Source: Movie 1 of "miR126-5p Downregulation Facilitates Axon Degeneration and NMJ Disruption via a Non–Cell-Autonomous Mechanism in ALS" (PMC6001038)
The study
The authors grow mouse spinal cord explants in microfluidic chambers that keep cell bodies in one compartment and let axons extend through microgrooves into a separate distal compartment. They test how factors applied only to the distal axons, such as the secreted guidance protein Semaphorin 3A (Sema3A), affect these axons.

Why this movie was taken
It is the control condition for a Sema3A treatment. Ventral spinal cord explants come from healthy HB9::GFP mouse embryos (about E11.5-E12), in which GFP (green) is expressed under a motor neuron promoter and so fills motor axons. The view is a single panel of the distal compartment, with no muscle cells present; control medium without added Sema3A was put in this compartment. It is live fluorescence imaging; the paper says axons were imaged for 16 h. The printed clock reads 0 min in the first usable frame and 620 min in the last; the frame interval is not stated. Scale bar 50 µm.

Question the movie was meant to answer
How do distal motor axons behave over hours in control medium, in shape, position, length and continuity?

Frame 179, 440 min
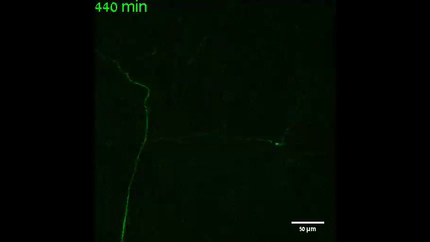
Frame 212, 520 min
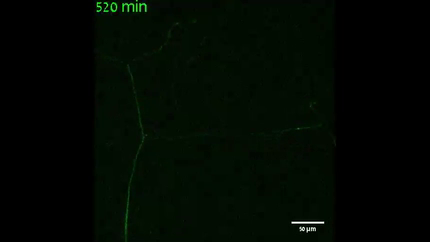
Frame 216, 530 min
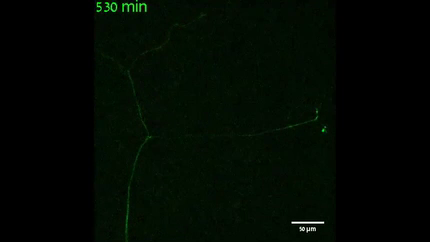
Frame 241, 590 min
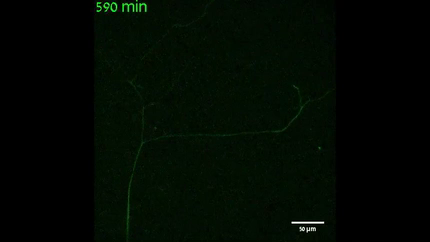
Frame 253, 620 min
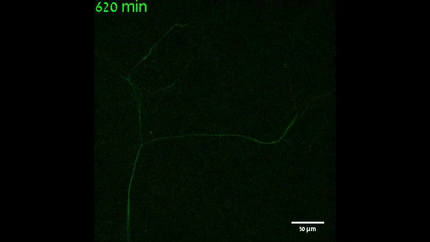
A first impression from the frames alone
A new process appears on a path of its own from a site about 50 µm beyond the original fork, while the original longer branch survives in place. Seen in frames: a GFP-bright tip lies off the shorter branch's path at 440 min, advances in steps from about 455 min, has a continuous process behind it by 530 min and reaches the field edge by about 575 min. From about 565 min the original longer branch is again faintly traceable, leaving near the old fork, so this is not that branch dragged sideways. Inference: either a collateral formed de novo on an older shaft far behind its tip, or a second axon used the shorter branch as a track and then left it. These are different modes of arbor growth without muscle or added guidance cue. The first appearance coincides with an image refresh, so the start time is uncertain.

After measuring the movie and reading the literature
New motor axon process leaves an older branch
In control medium one new thin motor-axon process grows out from partway along an existing branch and crosses the field in about two hours; it may be a second axon that followed the branch and left it, or a side branch, and both are ordinary axon behaviour.

The deciding tests, labelling of single axons and raw frames of the gap from 340 to 440 min, cannot be run here, so how this process arose is not settled. That it arose is clear, once, in the one control field.

In early frames there is no line along the later path, while the same measurement picks up the neighbouring long branch strongly. At 440 min a bright tip lies between the two old branches, with a faint tail pointing back to the shorter one, 50-70 µm beyond the old fork. It pauses about 20 min, then advances about 115 µm by 545 min at 76 µm/h, leaving a continuous process. The original long branch is still there, within a pixel of its early path but much dimmer, so the new process is not that branch displaced. The start cannot be timed well: the gap is essentially not updated between 340 and 440 min, and a faint spot ahead of the tip leaves room for a dim leading part.

The reader left open collateral or follower. One clue favours a follower: in the preceding hour a bright front runs out along the shorter branch and reaches the exit site near 425-430 min. Bright tips running along older axons are seen in 2 of 3 other movies. But several measurements go against it. The front is last seen some 65 µm from where the tip appears minutes later. Its arrival up the stem is not shown; the stem spot stays put and then goes. Two strands appear on the branch in freshly coded blocks at frame 169, but the lower one had kept nearly the same values since frame 139, and only one is seen at the full refresh. Bright stretches sit on this branch earlier with no process following. I put follower at 55% and collateral at 33%.

The paper uses Movie 1 only as the non-degenerating control, and the passages read do not discuss new processes. Its Fig. 2A stills show side processes new by 6 h in 2 of 2 non-degenerating fields and 0 of 1 Sema3A field, without comment. Figs 2-1 and 2-3 are fixed and add only that forks and bundles are common.

Nearest in print is PMC5478281, which describes growth cones following axons and detaching as the general view and explains shifting junctions by shaft zippering. Motor collaterals behind the tip are described live in zebrafish, PMC3549987. What is left is one more instance of a known kind of growth, of low interest. Uncompressed frames with sparse two-colour labelling would decide the mode.

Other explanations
1. Collateral formed on an older shaft, about 33%. For: mid-shaft base, tip already off the shaft when first seen, front and tip not continuous, one strand at f179. Against: does not by itself predict the front reaching the site beforehand. The frames that would show it are frozen.
2. A wave along the same axon that sets off a collateral, about 5%. For: a front and a single shaft. Against: no single-axon evidence; following tips are common in the groove movies.
3. A dim or out-of-focus process that brightened, or an axon entering from the left edge, about 6%. For: faint spot ahead at 440 min; the join looks smooth toward the left in f190-193. Against: no line in early frames; steady advance.
4. Long branch dragged sideways, or codec artefact, about 1%. Against: both lines coexist in refreshed frames f216-253.
Shaft zippering or straightening moves the join but does not make an advancing free tip.

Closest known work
PMC5478281 (opened by passages), nearest: mouse olfactory explants in time-lapse. It gives as the general view that growth cones follow neighbouring axons and later detach, motor axons included, and itself reports shaft zippering that shifts junctions. Same: explant axons, shared shafts, moving junctions. Differs: olfactory axons that grow unbranched, focus on shafts. What is left as new: one instance in mouse motor axons in a chamber without muscle. 
PMC3549987 (opened by passages): zebrafish motor axons form first branches by growth-cone bifurcation, later ones as collaterals. Same: motor collaterals behind the tip. Differs: in vivo, muscle targets. 
PMC8899016, PMC10987652 (search summaries only): collateral branching in sensory and cortical axons. PMC3043002 (search summary only): Npn-1 in motor and sensory axon interactions.

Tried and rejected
Long branch dragged sideways: rejected. Codec ghost for the process: rejected after f216, kept as a limit on start time. Two strands as proof of two axons: tested, ambiguous. Front arriving up the stem, claimed in my first draft: tested and withdrawn. Brightness before and after to separate follower from collateral: inconclusive. Movie 2 as a negative control: one degenerating field, too little.

